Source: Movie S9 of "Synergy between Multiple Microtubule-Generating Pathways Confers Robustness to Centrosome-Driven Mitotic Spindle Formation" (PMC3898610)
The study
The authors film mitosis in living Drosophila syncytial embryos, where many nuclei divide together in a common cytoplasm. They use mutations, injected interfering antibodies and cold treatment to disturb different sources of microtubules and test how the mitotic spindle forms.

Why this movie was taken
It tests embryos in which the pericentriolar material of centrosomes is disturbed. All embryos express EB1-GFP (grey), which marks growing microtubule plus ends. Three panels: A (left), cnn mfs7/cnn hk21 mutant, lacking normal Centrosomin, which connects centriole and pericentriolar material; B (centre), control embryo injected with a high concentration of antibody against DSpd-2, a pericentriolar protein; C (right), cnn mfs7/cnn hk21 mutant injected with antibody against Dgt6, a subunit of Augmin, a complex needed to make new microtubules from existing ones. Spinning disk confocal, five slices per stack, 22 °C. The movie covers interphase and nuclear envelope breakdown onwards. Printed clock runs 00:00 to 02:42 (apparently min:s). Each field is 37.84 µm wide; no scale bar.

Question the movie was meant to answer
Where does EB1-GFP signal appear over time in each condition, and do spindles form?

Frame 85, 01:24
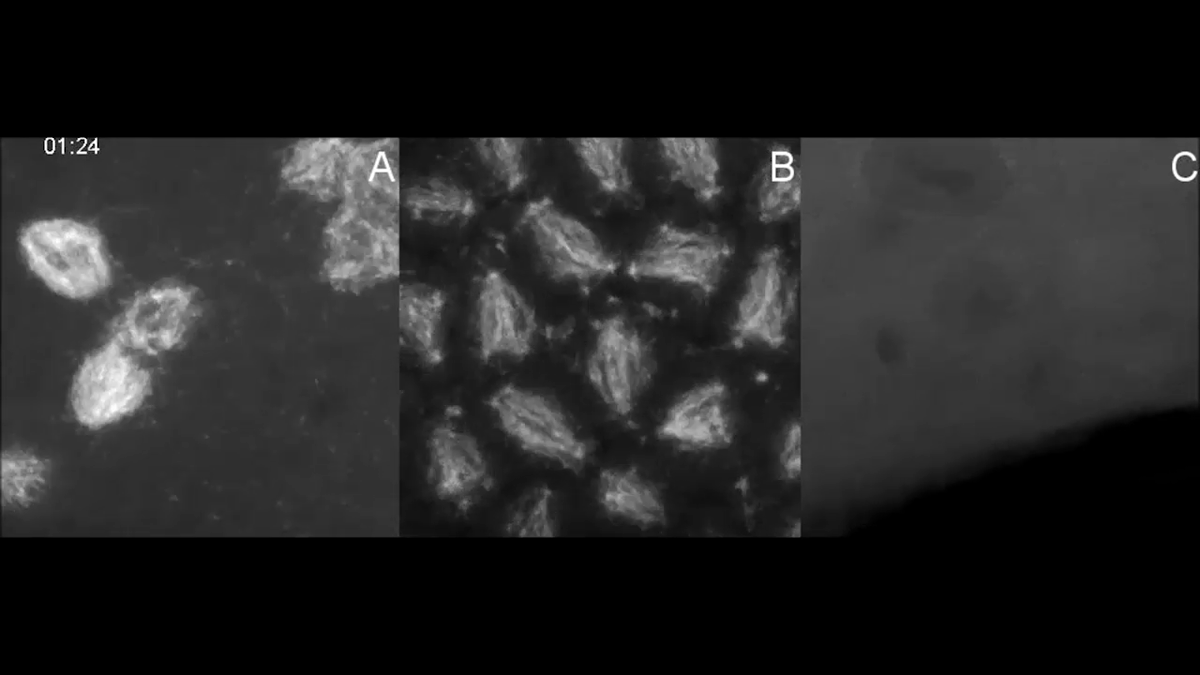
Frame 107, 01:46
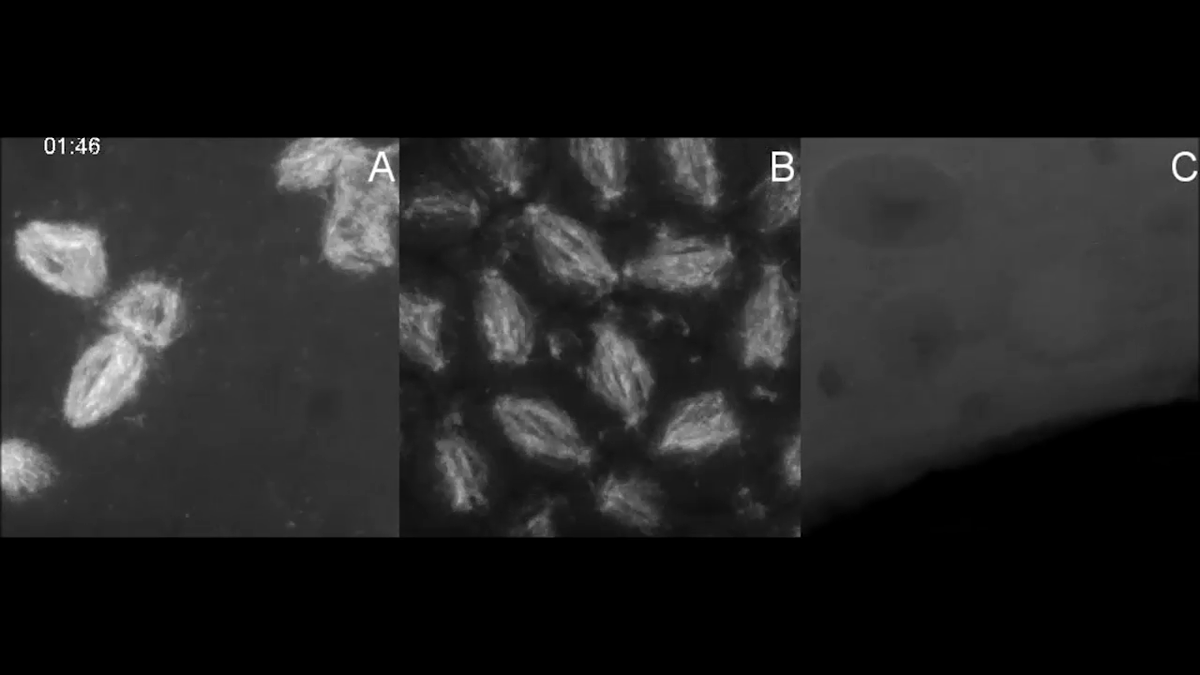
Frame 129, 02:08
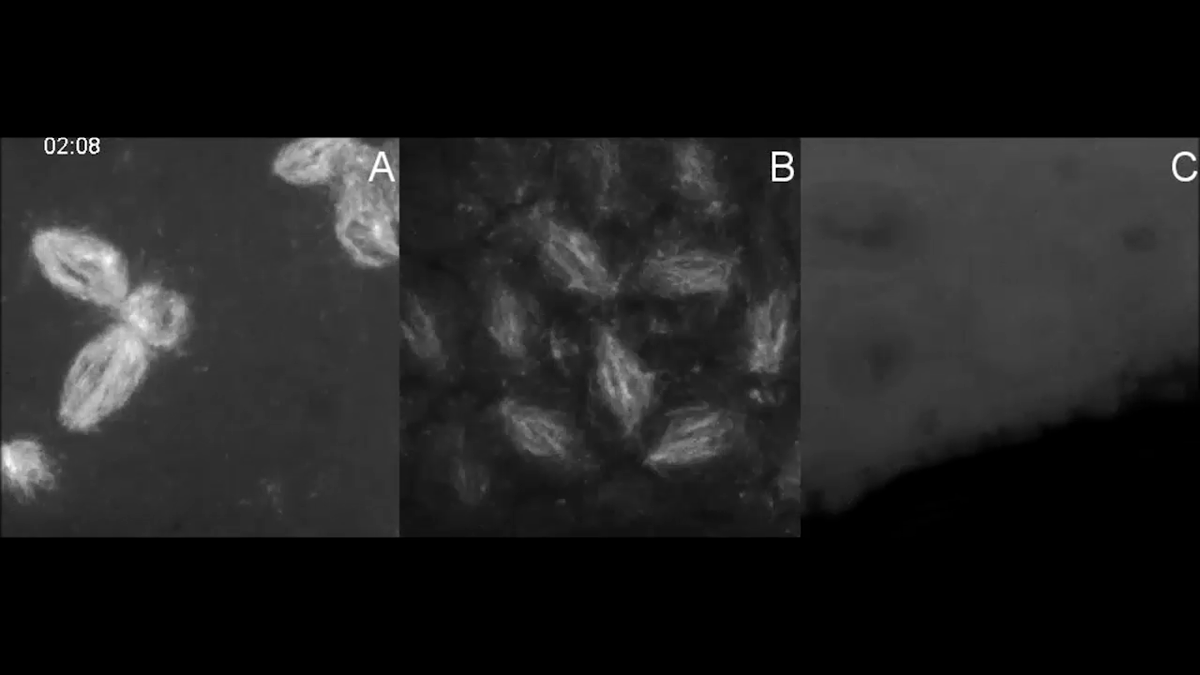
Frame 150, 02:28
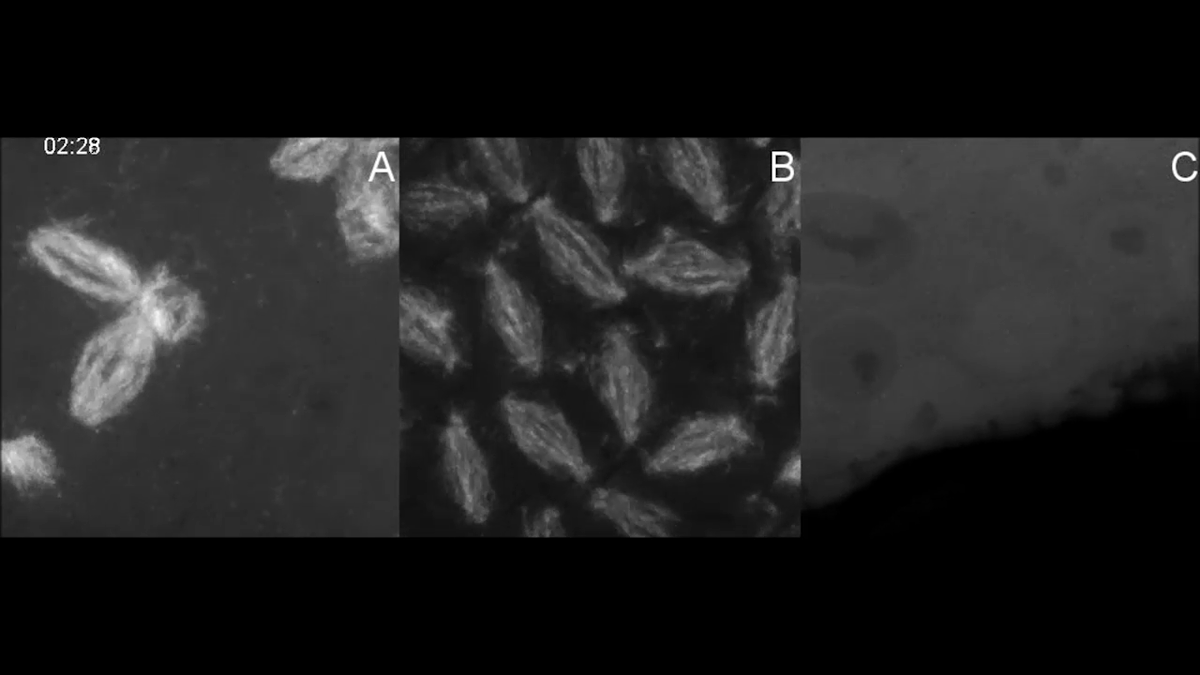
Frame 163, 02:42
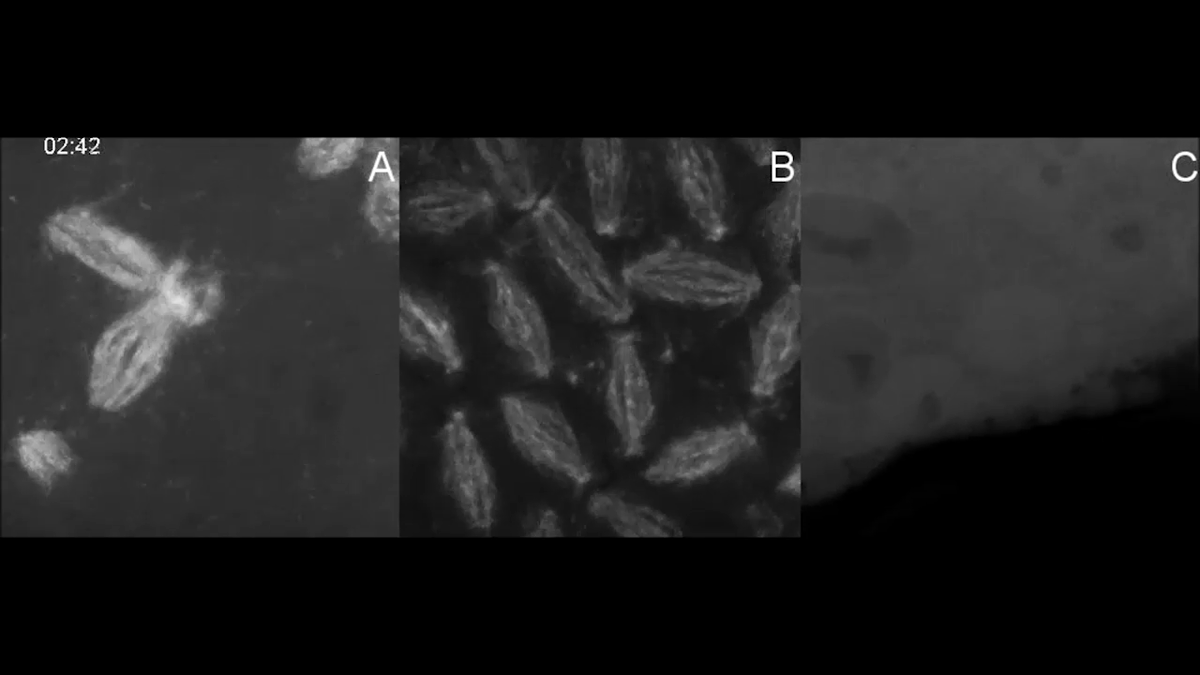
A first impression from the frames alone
A nucleus-sized region becomes slightly brighter than cytoplasm without any fibres. Seen: a smooth disc about the size of a nucleus is faintly brighter than its surroundings, with no bundles; it lies close to where a dark nucleus was seen earlier. Established: other work in fly cells reports that soluble tubulin can accumulate in the nuclear region after envelope breakdown. Inference: EB1-GFP may concentrate in a former nuclear volume without polymerisation there. That would separate enrichment of spindle components from microtubule nucleation, and place the anti-Dgt6 block after enrichment.

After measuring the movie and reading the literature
Faint EB1 glow, perhaps in one opened nucleus
In one fly embryo that cannot build spindles, a smooth nucleus-sized disc becomes about 5-10% brighter in the microtubule-tip protein EB1 than its surroundings without any fibres; it may be one opened nucleus filling with soluble protein, as is well known for tubulin, but two other opened nuclei only reached the cytoplasmic level.

The disc is real, but what it is remains uncertain. In the cnn mutant embryo injected with anti-Dgt6, a smooth nucleus-sized disc appears at about frame 74-84, peaks at 1.10 of cytoplasm at frames 110-116 and stays above it to the end. Against a null searched for the brightest position in the same way, none of 85-87 positions matched it at frames 98-116, but 3% did at frame 158. Corrected for edge shading, the excess is 9-11% early and 5-7% late.

Two tests the reading needs did not come out cleanly. First, continuity: the right-edge nucleus R brightens from 0.85 to 0.97 between frames 36 and 72, and the disc follows nearby. R's position predicted from three neighbouring nuclei is 30 px off at frame 80 and 7-10 px at frames 104-110, with a nuclear radius of about 40 px. R's chromatin is lost on the way, the disc lacks a chromatin shadow, and a stationary bright spot precedes it. Second, repetition: of three nuclei in panel C that faded, only R (if it is the disc) clearly exceeds the cytoplasm. L and BR stop at 0.96-1.01; an off-centre patch beside BR reaches about 1.10 but was picked as a maximum. The authors' still of this condition also shows parity, not excess. A third test, an inert probe with a histone marker, cannot be done here.

In favour, three of three measured nuclei in panel A, same genotype without antibody, are smooth and 10-18% brighter than cytoplasm before fibres form inside, and five of six tracked positions in the anti-Dgt6 Tubulin-GFP movie climb from about 0.78 to 1.14-1.18. So a modest overshoot of soluble EB1 in one opened nuclear volume is the best reading, about 60%; an out-of-focus or organelle-poor cytoplasmic domain is about 30%.

The paper defines envelope breakdown by influx of soluble Tubulin-GFP and EB1-GFP, so filling is in the paper; excess is not discussed in the passages read. The nearest known result is free tubulin enriched about 1.6-fold in the nuclear space of colchicine-treated fly embryos. In worm oocytes even tetrameric GFP concentrates there, so no EB1-specific mechanism is needed. What would be new is only EB1 in one disc of one embryo. The first reader's inference that the anti-Dgt6 block acts after enrichment fits the Tubulin-GFP movie, but it is not shown for EB1; mechanism is untested.

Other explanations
1. Out-of-focus or organelle-poor cytoplasmic domain, not a nucleus: about 30%. For: no chromatin shadow, focus drift, a stationary bright spot at f60-84 that precedes the disc, a 20-30 px early position error, and L and BR not exceeding cytoplasm. Against: nuclear size and roundness, and a late position matching R's prediction.
2. Unopened nucleus importing EB1-GFP: about 5%. For: panel A nuclei already exceed cytoplasm in what Fig 6A labels pre-NEB. Against: panel C nuclei start at 0.84-0.88 and the top nucleus stays at 0.87.
3. Display, shading or compression artefact: under 5%. For: the contrast is few grey levels and late significance is marginal. Against: survives plane, edge-distance and optimised-null controls at f98-116, and moves with the field.
4. Unresolved short microtubules in the disc: under 10%, can coexist with the main reading. Against: no comets or excess texture, but compression could hide faint ones.

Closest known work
Nearest: PMC4114980 (opened; Drosophila): citing Yao et al. 2012, unpolymerised tubulin is about 1.6-fold enriched in the nuclear space of colchicine-treated syncytial embryos. Same: tissue, stage, enrichment without polymerisation. Differs: tubulin not EB1, drug not Augmin loss. Left as new: only that EB1-GFP might do the same, weakly, in one disc.
PMC11222656 (opened; C. elegans oocytes): tubulin, unpolymerisable tubulin and tetrameric GFP concentrate in the nuclear volume at GVBD; cites dextran enrichment in fly embryos. Same: diffuse excess, generic volume explanation. Differs: organism, proteins.
PMC9273622 (opened; C. elegans embryo): LIS-1, NUD-2 and LIN-5 accumulate under nocodazole; dynein and free GFP do not. Same: microtubule-independent enrichment. Differs: no EB1 result in the passages read.
PMC6261614 (not opened; abstract): Cyclin B, Polo and Ran co-localise with the Drosophila spindle matrix.
Yao 2012, Hayashi 2012, Schweizer 2015 and Métivier 2021 are known here only through those papers.

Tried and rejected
Tracking R's chromatin into the disc failed after about f78. Predicting R's position from neighbours gave 30 px error early and 7-10 px late: suggestive, not proof. Testing whether all opened nuclei overshoot: L and BR do not. Four other EB1 movies could not test it because asters or spindles cover the nuclei; mmc6 was opened but not analysed. Edge-matched values for M at f150-162 contradict the plane measure and were not relied on. Searches for EB1 enrichment found no matching paper.

